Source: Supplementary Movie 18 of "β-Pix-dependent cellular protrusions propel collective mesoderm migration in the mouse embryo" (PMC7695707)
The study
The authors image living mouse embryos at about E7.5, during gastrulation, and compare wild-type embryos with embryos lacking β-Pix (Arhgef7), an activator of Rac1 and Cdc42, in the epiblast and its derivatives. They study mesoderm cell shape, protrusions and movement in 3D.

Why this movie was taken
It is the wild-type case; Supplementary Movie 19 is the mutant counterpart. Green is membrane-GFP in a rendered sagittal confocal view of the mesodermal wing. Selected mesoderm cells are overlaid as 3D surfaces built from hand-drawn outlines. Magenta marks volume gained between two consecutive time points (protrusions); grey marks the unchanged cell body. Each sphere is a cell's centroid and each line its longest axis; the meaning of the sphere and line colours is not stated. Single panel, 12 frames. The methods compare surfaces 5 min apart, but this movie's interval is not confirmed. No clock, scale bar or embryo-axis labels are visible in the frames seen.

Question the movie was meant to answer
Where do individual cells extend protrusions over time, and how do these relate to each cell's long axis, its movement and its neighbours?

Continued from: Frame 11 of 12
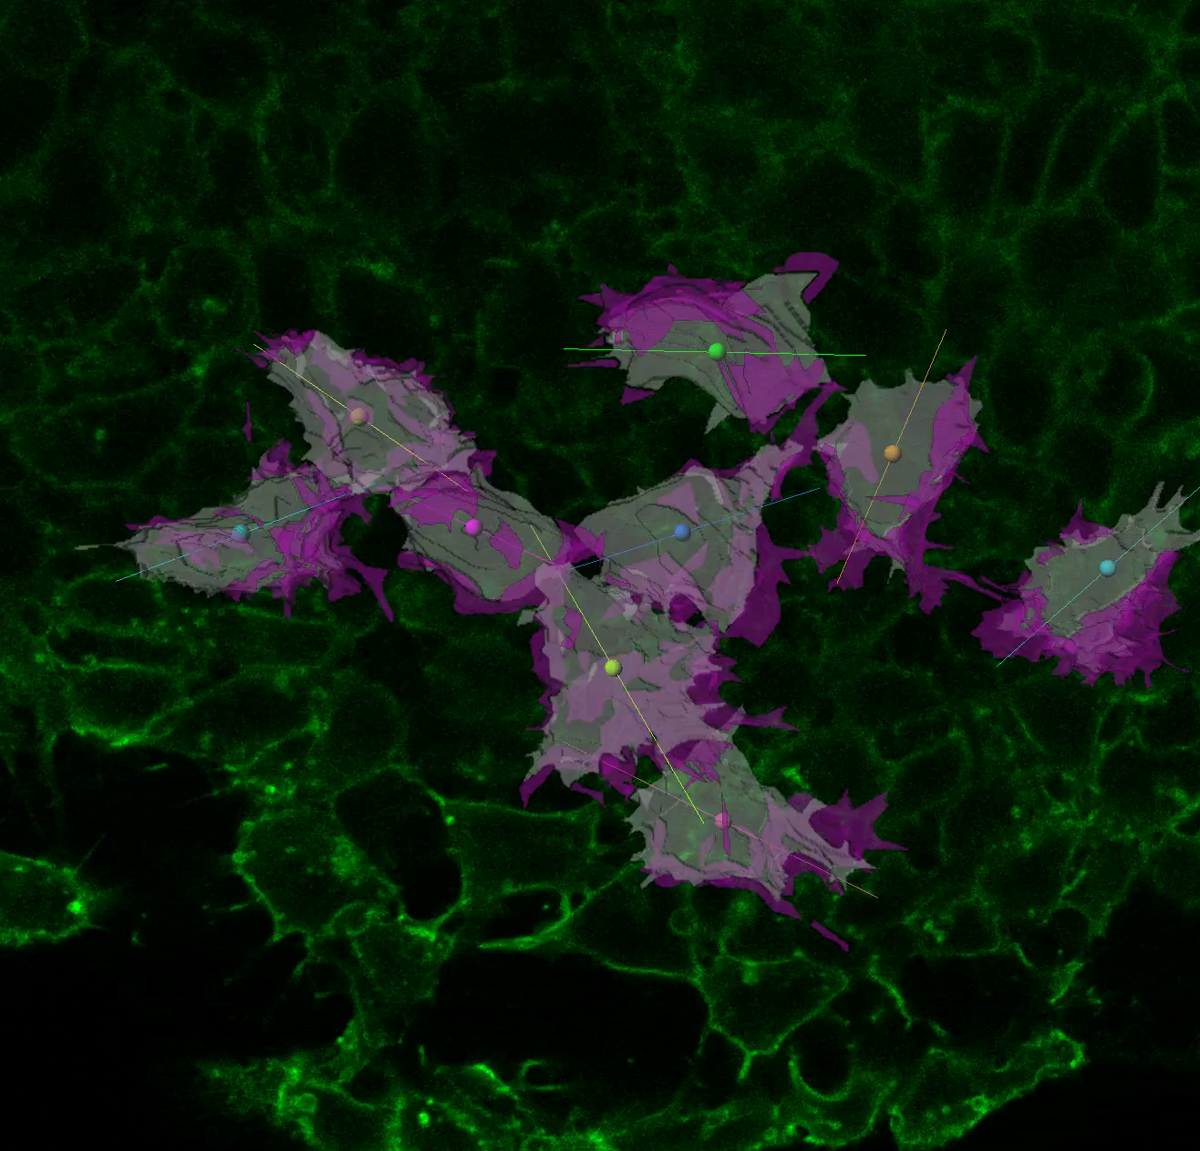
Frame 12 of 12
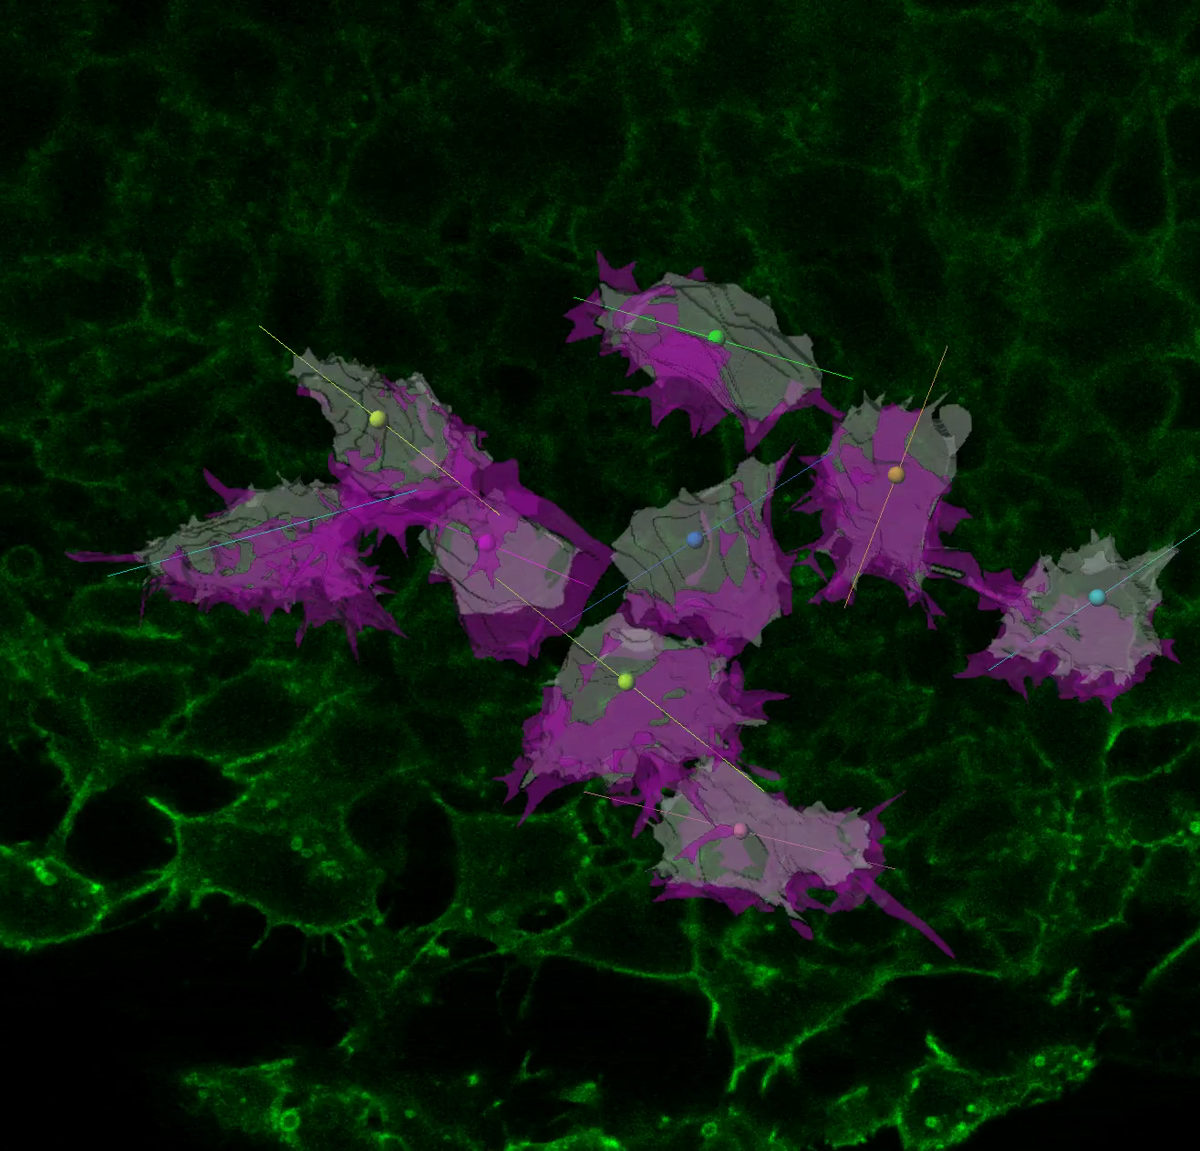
The mesoderm cells finish the movie still converting some trial protrusions into movement and withdrawing others. The far-right cell again makes the clearest advance, nearly 4 µm: its body fills more of the earlier fan and its rear processes shorten. Its partner advances along its stalk and thickens the process between them; their edges meet or overlap in projection, so contact is more plausible but unproven.

The cell nearest the outer layer fills its broad sideways process with body and sends a long, thin one obliquely toward that layer. The central cell beside the uppermost one mostly withdraws its backward process and gains on the side facing the outer layer, yet its axis still tilts toward the remaining stub. Its neighbour spreads a broad, smooth-edged sheet, probably by branched actin growth.

The uppermost cell gains spikes below while its centroid has shifted slightly the other way. Outer-layer drift could account for several of the smaller advances, and wide gain across exposed faces may partly be movement in depth. Overall, protrusion, axis turning and travel often fall in the same interval; a few protrusions clearly come first, and none guarantees movement.

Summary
Wild-type mesoderm cells migrate by repeatedly testing protrusions, keeping some and withdrawing others. Probably actin extends the front, adhesion gives it traction and contraction retracts the rear; the movie shows only the resulting shapes. A companion reconstruction of the same cells shows that marked gain is what a cell adds by the next time point, while centroid and axis describe the current one. No clock is visible; if the interval is 5 min, the series spans about 55 min.

Across the movie, peripheral gain is about four times more common on the side facing the outer layer than on the opposite side, with about half on the flanks. In frames 1–3, the cell nearest that layer extends a fork and then carries its body into it. In frames 3–8, the lower central cell turns strands into broad protrusions, then a stalk into body. In frames 8–12, the far-right cell loses a trailing process, fans out elsewhere and advances. The nine centroids end roughly 15–30 µm from their starts, by the companion's scale bar. All lie closer to the outer layer's starting position, but that layer also shifts outward by roughly 12–15 µm, so the slower cells' net travel may be largely drift.

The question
The movie answers this partly. Cells protrude at several sites, including flanks and rear, often across the long axis. Axis turning and body movement usually coincide with protrusion at this time resolution. Clear precedence is rarer: the far end cell's long processes precede its axis turn (frames 1–5), the lower central cell's strands precede its broad protrusion and advance (3–5), and the cell nearest the outer layer turns toward sideways processes before travelling (9–12). An independent study of mouse mesoderm likewise describes projections sent in several directions before the cell body moves, like trial and error (PMC6450669). The axis is an imperfect guide, and protrusions can fail (frames 8–10). Cells keep protruding beside neighbours, but overlap in projection leaves contact unproven, and the nine cells are a selection: other mesoderm cells occupy some of the apparent gaps. Gained volume also includes body displacement. Few cells, drift and an unconfirmed interval prevent firm rates. This movie alone cannot show that β-Pix is responsible.

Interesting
First, the lower central cell and the cell ahead first draw apart and then close again, ending near their starting spacing, while the right-hand pair nearly doubles its spacing yet extends a process across the gap (frames 11–12). Thin contacts might coordinate separate cells; most colliding mouse mesoderm cells stay in contact (PMC6450669). Confidence is low to moderate; mosaic membrane labels and laser cutting of processes could test it.

Second, several central and far-end cells shift sideways until about frame 6, then partly return while still nearing the outer layer. Surrounding tissue beyond the reconstructed cells shows a smaller sideways shift and reversal, so embryo drift or rotation probably explains much of it, though a shared change of direction may add to it. Tracking epiblast and endoderm nuclei as references would separate them.

Third, dark spaces beside the outer layer, present from the start, look larger by frame 12 and are crossed by thin membrane strands. Fluid-filled space may be opening, but the optical plane could have changed. Confidence is low; a fluid tracer, layer markers and full 3D stacks would test it.

